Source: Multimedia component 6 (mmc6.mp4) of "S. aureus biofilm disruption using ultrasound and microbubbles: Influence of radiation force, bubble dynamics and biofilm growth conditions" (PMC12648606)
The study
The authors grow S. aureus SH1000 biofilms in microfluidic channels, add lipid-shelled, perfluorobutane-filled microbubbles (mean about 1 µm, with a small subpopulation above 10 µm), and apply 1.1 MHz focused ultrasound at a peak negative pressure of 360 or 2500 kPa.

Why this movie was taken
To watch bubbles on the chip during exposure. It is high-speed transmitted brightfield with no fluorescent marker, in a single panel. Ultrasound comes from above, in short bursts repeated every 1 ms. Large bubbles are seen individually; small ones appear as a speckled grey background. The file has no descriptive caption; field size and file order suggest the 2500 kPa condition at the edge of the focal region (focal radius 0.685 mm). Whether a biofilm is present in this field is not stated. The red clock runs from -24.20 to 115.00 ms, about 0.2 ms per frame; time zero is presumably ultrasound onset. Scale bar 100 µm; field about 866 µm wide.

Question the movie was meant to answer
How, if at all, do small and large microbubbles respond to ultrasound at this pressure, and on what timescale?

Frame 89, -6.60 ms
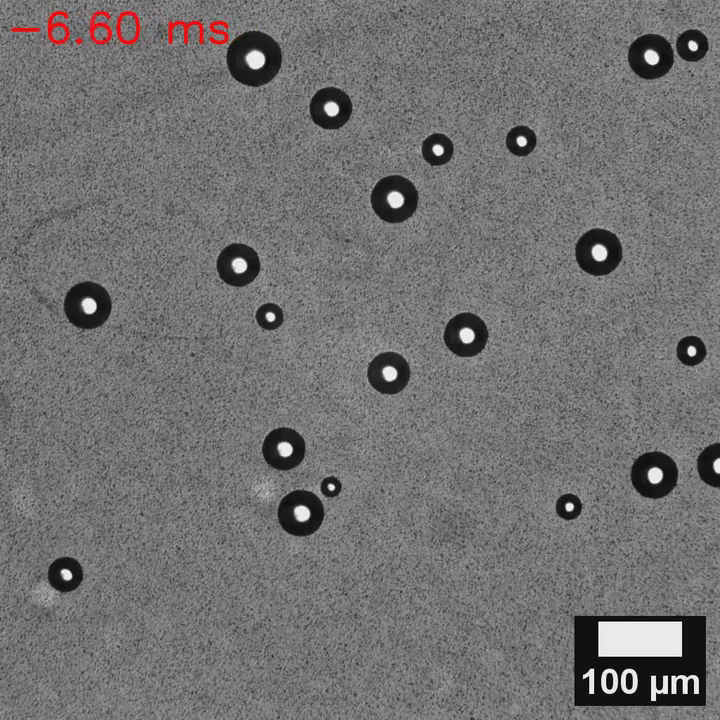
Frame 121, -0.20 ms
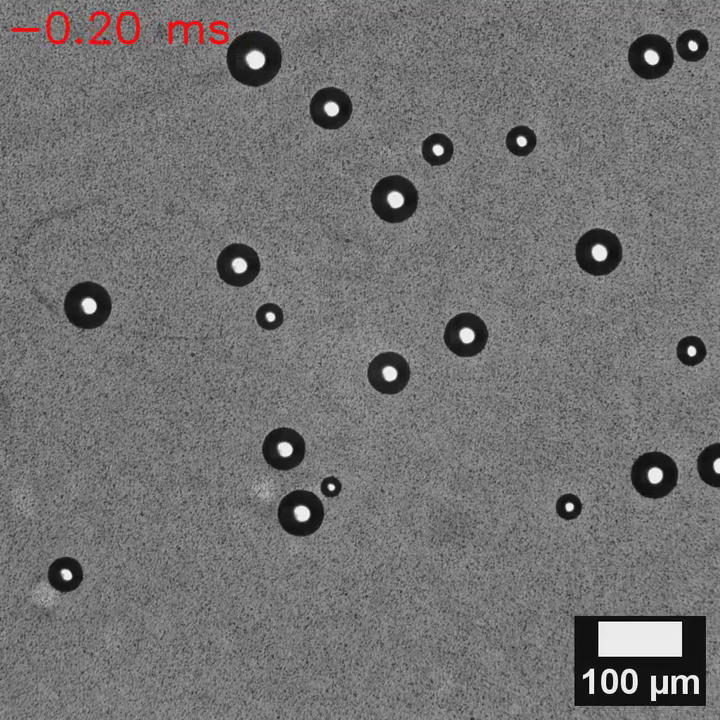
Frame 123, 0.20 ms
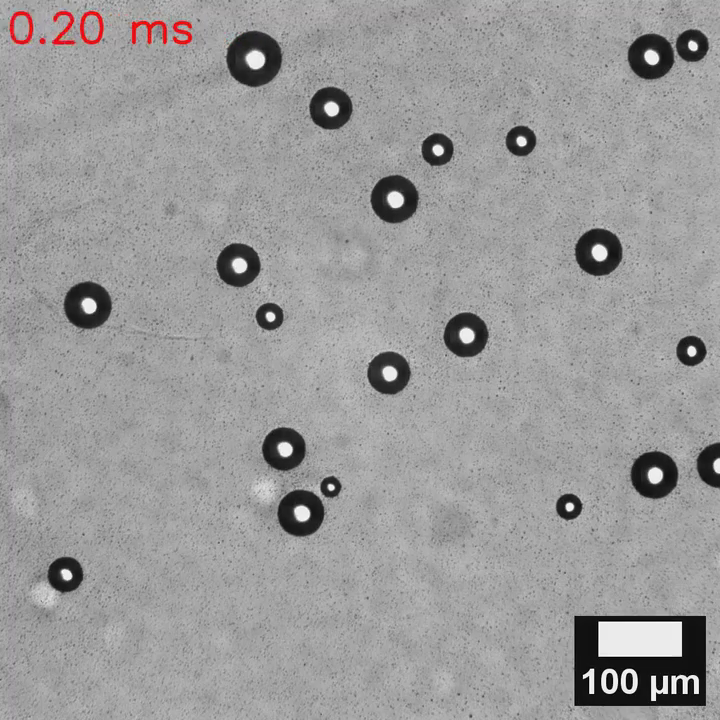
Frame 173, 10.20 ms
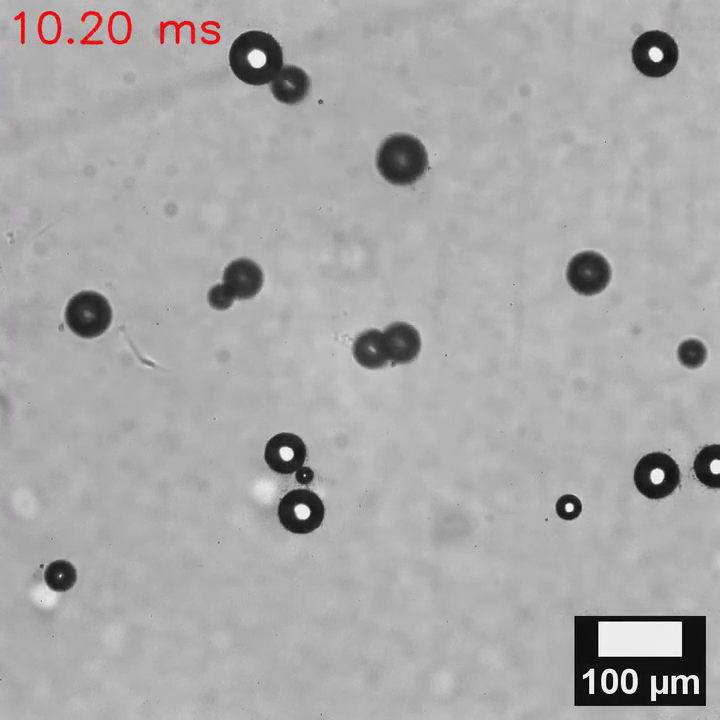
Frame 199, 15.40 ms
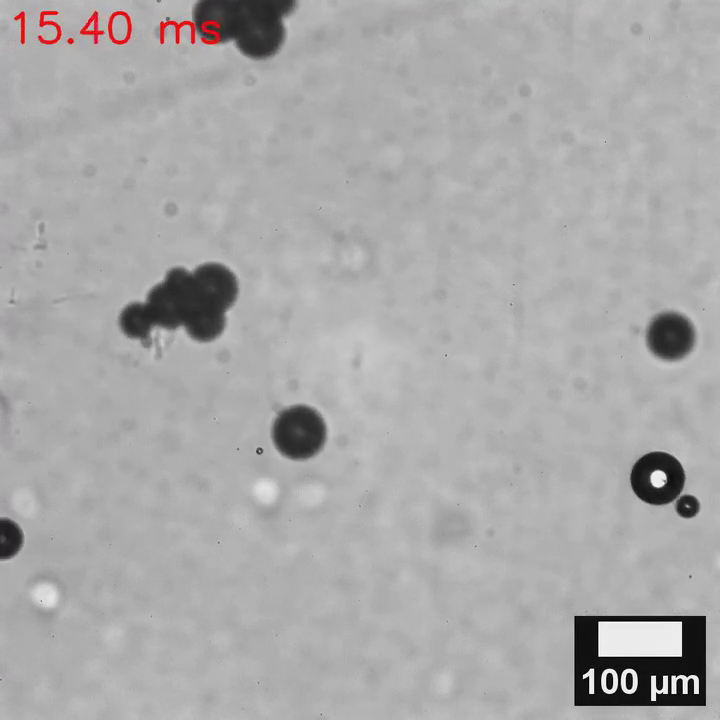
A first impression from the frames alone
Each burst tugs the large bubbles sideways, and they spring back, until they yield after about six bursts. Seen (measured in the notes): each burst shifts many large bubbles toward neighbours, and they return almost fully within 1 ms. The typical tug grows from about 0.4 µm at 1 ms to 1.8 µm at 5 ms, and breakaway starts near 6 ms. Known: a free bubble resting under a smooth flat roof has no lateral restoring force, so near-complete recoil needs a pinned contact line, a soft adhesive layer such as lipid or biofilm matrix, or elastic return of liquid and chip. Inference: the bubbles may be tethered viscoelastically and loosened burst by burst, so each one could report local adhesion or gel stiffness and its yield point. Falling acoustic shielding as the small bubbles clear is a competing reason for the growing tug.

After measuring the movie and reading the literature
Large bubbles jump and recoil at each burst
At each high-pressure ultrasound burst large bubbles jump sideways, mostly toward their neighbours, and most spring back within a millisecond; their outlines narrow and re-widen in step, which fits, but does not prove, bubbles stuck to the plastic wall that are partly pulled off and settle back.

What was not tested comes first. Nobody varied the surface or the biofilm here, the contact line is not imaged, and no field lacks small bubbles. The mechanism is therefore inferred.

The motion itself is seen. In the main movie 18 of 21 large bubbles have moved by 1 ms and 20 of 21 at 5 ms. The median tug grows from 0.40 to 1.72 µm. Most go toward their neighbours, 17 of 18 at 1 ms and 17 of 20 at 5 ms, though three go clearly away at 5 ms. After the 5 ms burst 18 of 20 recover more than half; two do not. So the first reader saw a real effect, but recovery is incomplete and breakaway is gradual, with no common yield at six bursts.

The fast movie mmc7 shows three bubbles recoiling in about 0.1-0.2 ms. Wall marks stay put and nearby dots show no common motion. The dense field in mmc5 repeats the effect. At 360 kPa only one isolated bubble could be tested, and it did not move.

The first reader suggested tethers loosened burst by burst. That predicts slower recoil as bursts accumulate. It came out negative: recoil was slower in 8 of 16 paired bubbles from burst 3 to 5, and 8 of 16 from 5 to 7. One of three bubbles in mmc7 nonetheless creeps, so slip occurs. The small-bubble haze falls from about 22% to 2% as tugs grow, which makes reduced shielding likelier, by correlation only.

What holds them? Outlines shrink during the tug in 17 of 19 bubbles and blur does not imitate this. The outline is not stretched along the pull (14 of 15 tugs). Where detachment could be followed, four of four bubbles became smaller and lost the wide bright centre, but sixteen others could not be followed. A ray model links that change to a flat-contact cap becoming a sphere, and the channel is untreated hydrophobic plastic. Partial peeling and re-spreading of a wetted cap fits best. A pinned patch with a vertically stretched bubble would look much the same from above, and the largest mmc7 bubble barely narrows in later bursts.

The paper calls these bubbles initially unaffected, and Fig. 4 plots only later tracks; supplement images would not open. Push and pull-back that grows with pulses is already in print for cell-bound bubbles. What remains is a new case, not a new kind.

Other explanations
1. Tether softened burst by burst (lipid or matrix), the first reader's reading: about 12%. For: recoil, creep of 1 of 3 mmc7 bubbles. Against: no slowing of recoil in 16 paired bubbles; flat-contact optics. An elastic tether that does NOT soften is not excluded by this test.
2. Fixed contact patch, bubble and shell stretched elastically: about 25%. For: narrowing plus recoil; vertical stretch would give the same top view. Against: no in-plane stretch along the pull (14 of 15); a bare capillary recoil should be faster (inference), but shell or contact friction could slow it.
3. Liquid or chip moving back: under 3% (wall marks, dots).
4. Defocus or vertical motion as the whole story: about 5%; direction follows neighbours in most bubbles, but a vertical part is likely.
Separate question, why the tug grows: falling shielding about 60% (haze falls from 22% to 2%), loosening about 15%, shrinking separations or mixtures the rest. This is correlation only; both trends simply run in time.

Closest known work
NEAREST OPENED: PMC8780975 (passages): cell-bound bubbles pushed during pulses, pulled back after, translation growing with pulses, return incomplete. Left as new: untargeted 12-40 µm bubbles on a wall, attraction between neighbours, sub-ms recoil, radius changing in step.
PMC7605868 (opened): a bubble indents gel and relaxes over 1-2 ms; authors could not rule out bubble deformation for small moves. Differs: gel, single bubble, push along the beam.
PMC6187510 (opened): Bjerknes forces on coated bubbles; no recoil passage found.
PMC11447920 (abstract only): pinned and spreading bubbles on electrodes, no ultrasound.
Memory lead, searched for and not found, unread: Kokhuis et al. (about 2013), targeted bubbles deformed by secondary Bjerknes forces that recoil like springs. If right, tug and recoil are known.

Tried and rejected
Wrong mmc7 scale in a check (its µm values discarded; corrected). Wall marks against a late frame were noisy (0.1-0.5 µm offsets); redone against the preceding frame. Looking for a fixed patch under a moving body: none resolved. Size dependence of recoil: r=0.23, not useful. Constant decay time was first argued from one mmc7 bubble; now replaced by 16 paired bubbles. Supplement images: could not be opened.

